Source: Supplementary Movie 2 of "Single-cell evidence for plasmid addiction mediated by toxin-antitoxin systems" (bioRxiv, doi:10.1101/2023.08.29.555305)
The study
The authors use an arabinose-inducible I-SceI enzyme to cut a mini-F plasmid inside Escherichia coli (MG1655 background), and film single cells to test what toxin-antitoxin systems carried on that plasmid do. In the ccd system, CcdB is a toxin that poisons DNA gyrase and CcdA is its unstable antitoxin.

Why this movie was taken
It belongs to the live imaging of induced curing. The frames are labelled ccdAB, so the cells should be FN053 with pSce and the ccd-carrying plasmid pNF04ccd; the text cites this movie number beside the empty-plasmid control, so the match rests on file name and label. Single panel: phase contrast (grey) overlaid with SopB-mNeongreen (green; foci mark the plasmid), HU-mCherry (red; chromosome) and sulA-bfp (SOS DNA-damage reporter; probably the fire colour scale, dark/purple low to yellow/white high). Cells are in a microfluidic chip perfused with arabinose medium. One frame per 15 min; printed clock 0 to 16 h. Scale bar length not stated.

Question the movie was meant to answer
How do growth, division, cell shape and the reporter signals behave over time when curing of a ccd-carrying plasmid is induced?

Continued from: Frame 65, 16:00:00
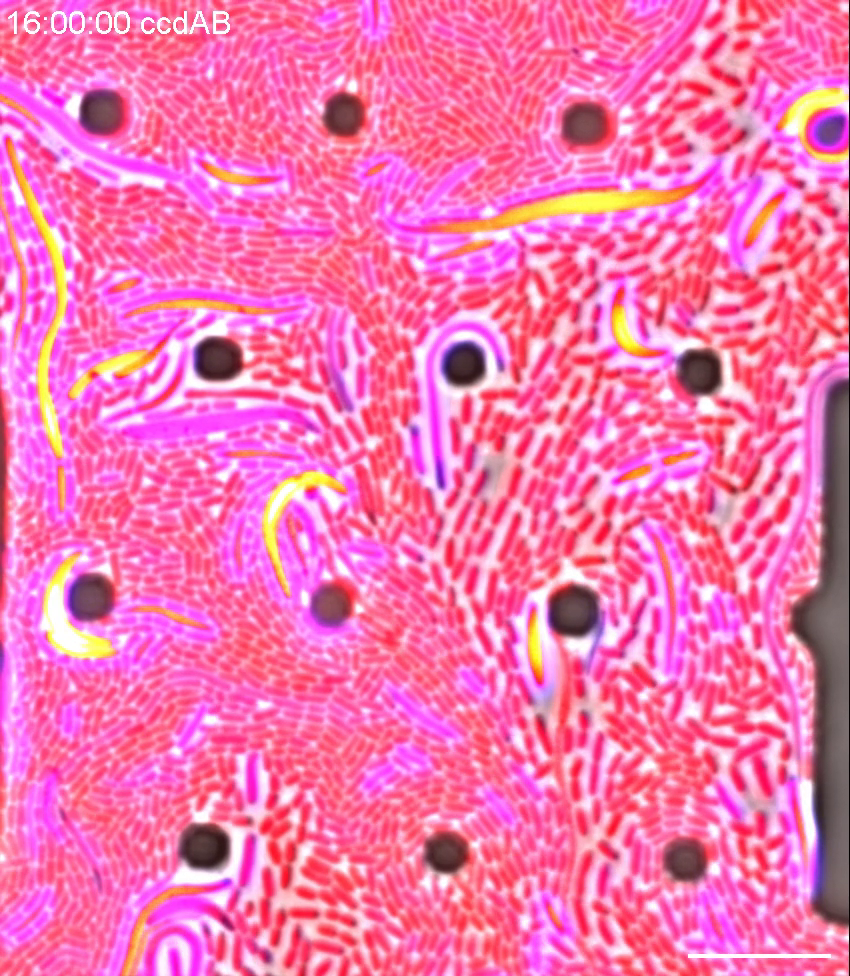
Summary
Mini-F ccd makes plasmid loss costly: in established biochemistry, Lon degrades unstable CcdA (PMC4963847), leaving CcdB free to poison gyrase, break DNA and trigger SOS, and SulA then blocks division. At 00:00, seven short rods carry SopB-mNeongreen foci and show no obvious sulA signal. Foci vanish from most cells by 00:45–01:15, consistent with I-SceI cutting the plasmid, yet the cells reach about 28 by 02:00. The sulA reporter rises from about 01:15–01:30. By 04:00 cell area has tripled again but number is only nearly 50; many cells are elongated, with HU-mCherry withdrawn from their poles.

Between 05:00 and 08:00 the response splits. Weakly induced rods multiply and some filaments resume division, while the most affected cells extend without septa, nearly stop growing or begin to die. Short rods dominate by 10:00 and fill the chamber by about 13:15. At 16:00 a few filaments remain strongly sulA-positive. Recovery probably reflects dilution of CcdB and repair of gyrase damage. Lysis is scattered: a pole at 05:00, compartments of two filaments at about 09:15–10:00 and 10:30–11:15, a broad bright cell at 11:30 and the once-looped filament at 14:45.

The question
Largely answered. After the foci disappear, growth continues and division fails in many cells but not all. Cells filament, polar DNA retreats and sulA rises (04:00 and 08:00 frames). The effect is transient for the population, because short, weakly induced rods take over (12:00 and 16:00), but lasting for a minority that stay filamentous, arrest or lyse.

The companion empty-plasmid movie supports ccd as the cause. Foci vanish there over similar times, yet most cells stay short and weakly induced, their number more than triples between 02:00 and 04:00, and the field is full by about 08:00. A few sulA-positive cells and filaments appear there too, so the cut or spontaneous damage adds some background. Each movie is one field, the founders differ in number, and display scales may differ. Overlapping signals may hide residual foci, and reporter persistence blurs when SOS ends.

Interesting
First, SOS level and growth come apart. The looped filament, with intermediate sulA signal, lengthens about sixfold between 04:00 and 08:00 and stops by about 10:00, while some of the brightest cells barely lengthen. Bright cells may lack usable chromosome or templates for transcription, or may simply keep reporter they no longer dilute. I am fairly confident of the pattern, less of the cause. Single-cell growth rates plus a fast-degrading sulA reporter would test it.

Second, death can be compartmental. In the looped and S-shaped filaments one segment loses its reporter while its neighbours keep theirs, so septa had probably closed off DNA-poor stretches that then leaked. Filaments also cut off short end cells; some have little HU-mCherry and do not visibly grow, while others become dividing rods. Fate may depend on whether an intact chromosome reaches each segment before septation. Confidence is moderate; a membrane dye, FtsZ and an origin marker would test it.

Third, SOS intensifies late in some cells: one short cell shed at 06:30 is weakly induced until about 07:15 and strongly induced by 08:30, hours after most foci vanished. Residual CcdB, delayed damage or hidden plasmid could explain this. Confidence is low; lineage tracking with tagged CcdB or a gyrase-resistant strain would help.

